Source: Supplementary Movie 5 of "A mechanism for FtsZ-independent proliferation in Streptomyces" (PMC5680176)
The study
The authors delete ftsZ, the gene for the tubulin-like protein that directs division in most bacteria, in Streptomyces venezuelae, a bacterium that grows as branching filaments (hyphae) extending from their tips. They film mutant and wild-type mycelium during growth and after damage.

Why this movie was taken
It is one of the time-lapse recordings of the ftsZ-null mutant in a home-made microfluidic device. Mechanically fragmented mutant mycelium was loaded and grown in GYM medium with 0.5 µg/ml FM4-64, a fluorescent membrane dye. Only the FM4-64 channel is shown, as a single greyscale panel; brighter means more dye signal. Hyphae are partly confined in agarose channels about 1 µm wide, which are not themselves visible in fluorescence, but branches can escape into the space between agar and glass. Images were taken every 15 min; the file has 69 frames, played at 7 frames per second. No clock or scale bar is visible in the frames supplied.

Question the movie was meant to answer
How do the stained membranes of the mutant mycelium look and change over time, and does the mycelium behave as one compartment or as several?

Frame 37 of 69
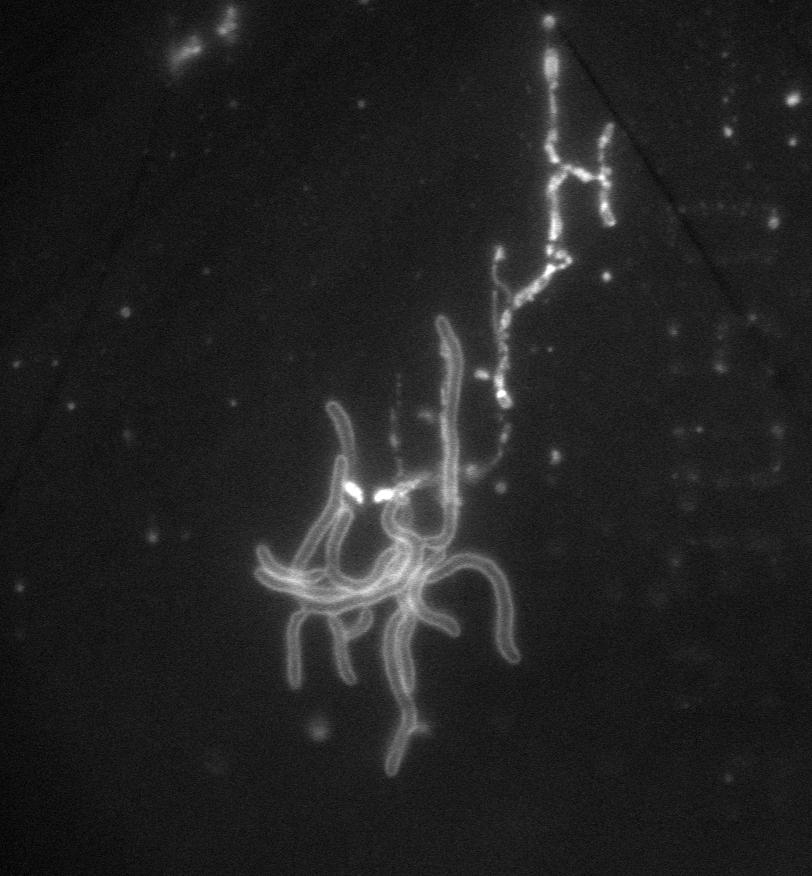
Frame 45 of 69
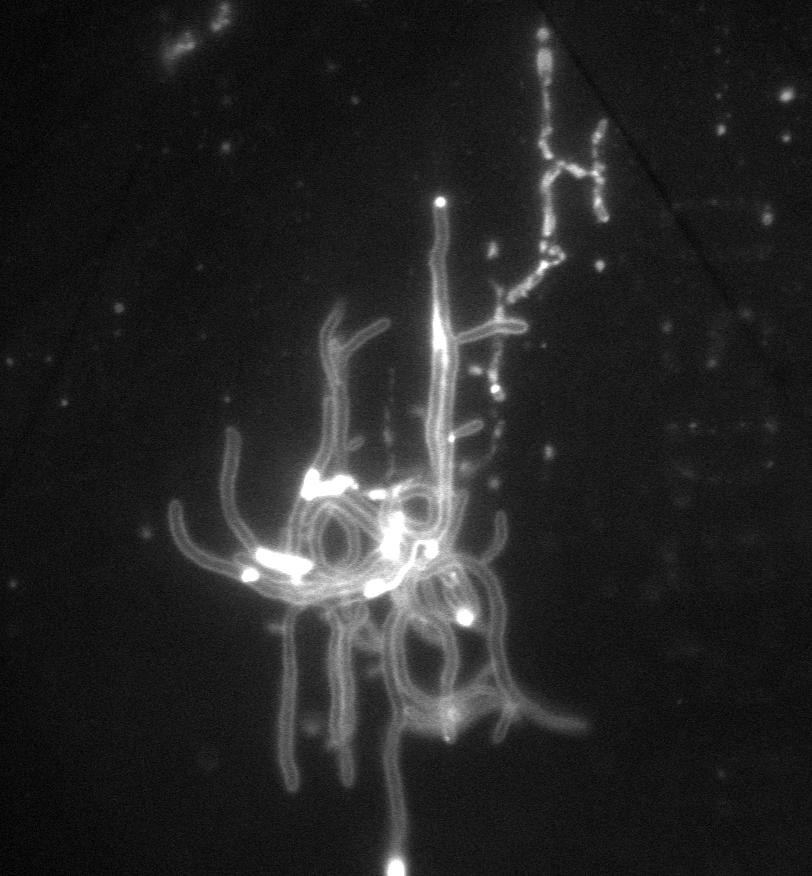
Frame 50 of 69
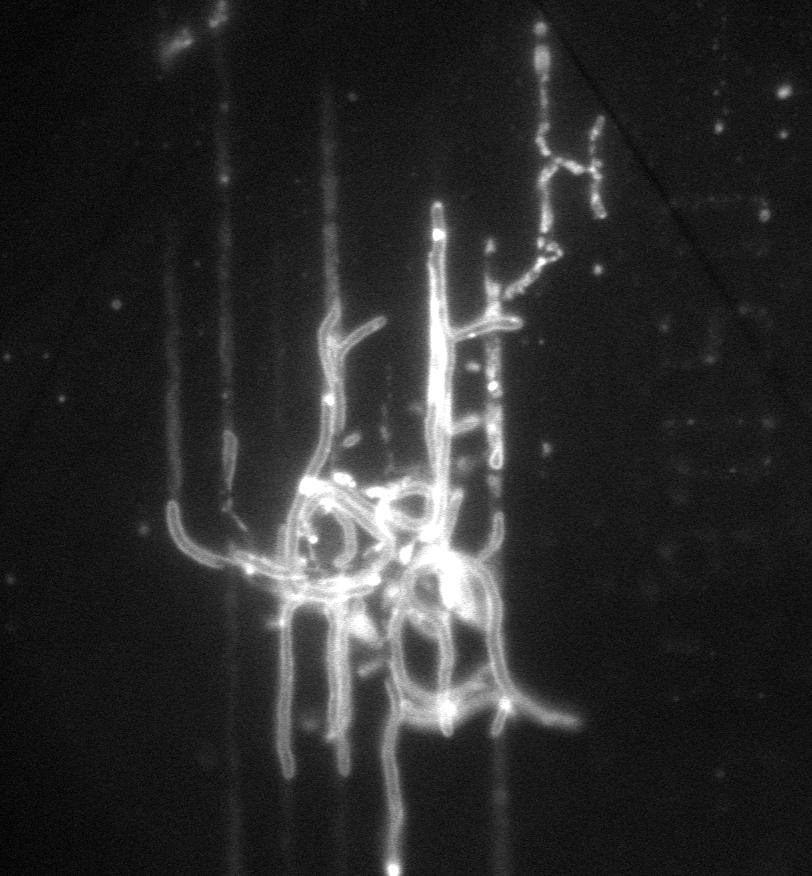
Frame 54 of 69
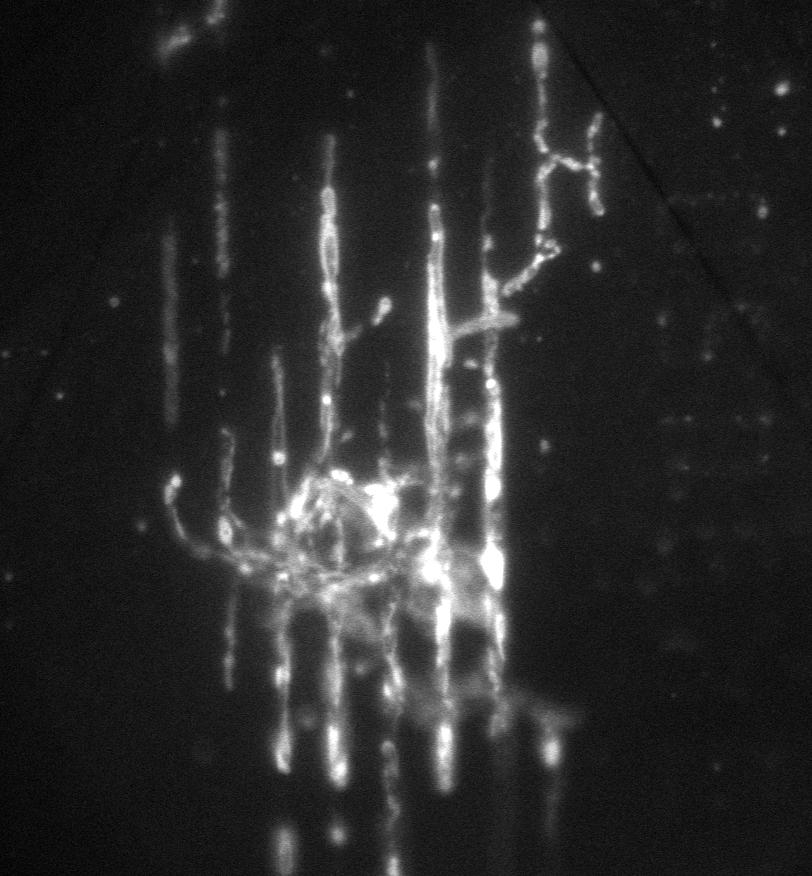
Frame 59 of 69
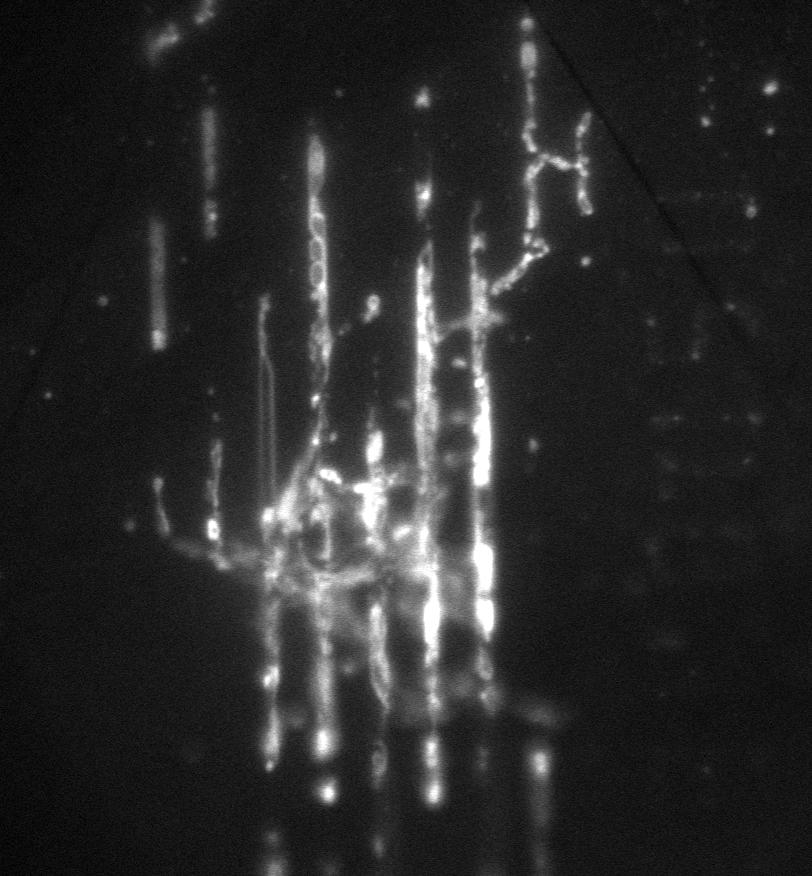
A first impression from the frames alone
Candidate rupture site: the lasting flare starts at the tip of a second hypha squeezed into the leading channel. Seen: from about frame 39 a second rounded tip climbs beside the leading hypha in the same channel. At frame 45 a bright tapering wedge appears at about that tip's position and just ahead of it, while paired outlines remain visible below. By frames 47-50 the wedge has lengthened, although most other first-flare patches have shrunk. Inference: the younger tip may have burst and pushed membrane and contents into the narrow space between the leading hypha and the channel wall, where they could not disperse. The notes read this as a bright stretch of the leading hypha and said no rupture site was visible. Squeezing two hyphae into a channel about 1 µm wide could be the mechanical trigger. The 15-min interval cannot show whether this came before the arrest.

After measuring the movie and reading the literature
Bright wedge at intact tip: no visible burst
When one bacterial colony abruptly stopped growing, brightly stained material appeared just ahead of a second filament squeezed into an occupied channel, but the matching bright-field movie shows that filament's tip still rounded and dense about 105 minutes later, so a burst is not supported, although a tiny leak there was not tested.

What could not be tested comes first. Frames are 15 min apart, there is no cytoplasmic marker, and two mutant colonies are too few to compare singly with doubly occupied channels. So where the breach began, and whether crowding caused it, are untested.

What is seen, in one wedge in one colony, is as the first reader described. A second hypha climbs beside the leading hypha at 17-18 px per frame and nearly stops after frame 44. The leading tip stops then too and moves back about 6 px. A bright tapering wedge appears at frame 45 with its base at the second tip, and lengthens through frame 50.

Supplementary Movie 4 is the bright-field channel of the same colony. It shows the second tip rounded and dense through frame 52, about 105 min after the wedge appears, with weakening at frame 53. Paling elsewhere in the colony is clear by frames 55-57, so lysis is detectable. This meets the first reader's own refuting condition, an intact dense tip through frame 47. A visible burst is not supported (1 of 1 tip intact).

Nor does the wedge have priority: it is 1 of 12 new bright patches in frame 45. The other mutant colony shows 11 patches at frame 51 with its hyphae still dark; in its one clear tip-beside-hypha example the spot lies on the neighbour, not ahead of the second tip (0 of 1).

The location is partly right. In the overlay the wedge base fills a gap ahead of the second tip that held an empty sheath before. But only 0.66 of base pixels and 0.57 of upper pixels fall outside dark hyphae at frame 45 after a 1 px offset, and fewer later.

One result goes against a simple 'debris from elsewhere' account. From frame 46 the second hypha itself becomes selectively bright, 248 against 144 for the leading hypha, after near-equal values at frames 44 and 45. A pinhole leak in or near that tip therefore stays possible, about 20%, and I give about 10% to it having helped disable the colony.

My best reading, inferred, is that the undivided mycelium failed as a unit and bright membrane gathered at this dead end. The paper already reports whole-colony lysis, brighter staining and membrane accumulations, with constraint as a presumed cause. What is left is the position of one wedge. Channel-induced tip rupture is known in fungi.

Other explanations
1. Visible burst of the second tip. Against: rounded dense tip through f52 in bright field, 1 of 1 tip. Mean grey (low is dense) 55 at f44, then 32, 32, 32, 34, 41, 36, 39, 40 (f45-52), 64 at f53; other positions show lysis as a rise from 7-30 to 50-120 by f55-57. The f44 value is not lower than later ones, so this series is not a calibrated density. About 5%.
2. Small puncture in or near the second tip, without loss of density. For: wedge base at the tip; second hypha selectively bright from f46; the patch outlasts most others. Against: no priority over 11 other patches in the same frame; not repeated in 1 example. About 20%.
3. Bright stretch inside the leading hypha. Against: its far outline stays separate and the plateau is displaced left. For: about 0.4-0.6 of upper-wedge pixels overlie it. About 15%, mainly for the thin upper part.
4. Old ghost sheath taking up dye: in the pocket, but the wedge extends beyond it; partial contribution plausible.
5. Movie artefact: unlikely; local, persists, and the independent bright-field channel shows arrest at the same frame.

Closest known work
Nearest: PMC5680176 (opened), same colony; lysis with brighter FM4-64, membrane accumulations, constraint as presumed cause. Left as new: only the position of one wedge ahead of one intact second tip.
PMC8262946 (opened): commentary on fungal hyphae whose tips rupture in channels narrower than themselves; different organism, and the tips really break. PMC8092280, its subject, was opened with a word search only, with no useful body passage.
PMC4990651 (opened in passages): strongly stained, electron-lucent Streptomyces compartments; no confinement rupture in those passages.
PMC4834629 (abstract only): explosive lysis sheds membrane fragments in Pseudomonas.

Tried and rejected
Tip tracking in the second colony failed (thresholds hit the window edge), so its arrest is judged by eye. Bright-field darkness summed over a fixed percentile in that colony stayed 43-55 and did not resolve lysis. Channel registration by correlation gave a weak peak at 1 px; I therefore do not rest the location on pixel fractions alone. Searches found no Streptomyces rupture from shared channels. Deaths in singly versus doubly occupied channels could not be compared with two colonies.

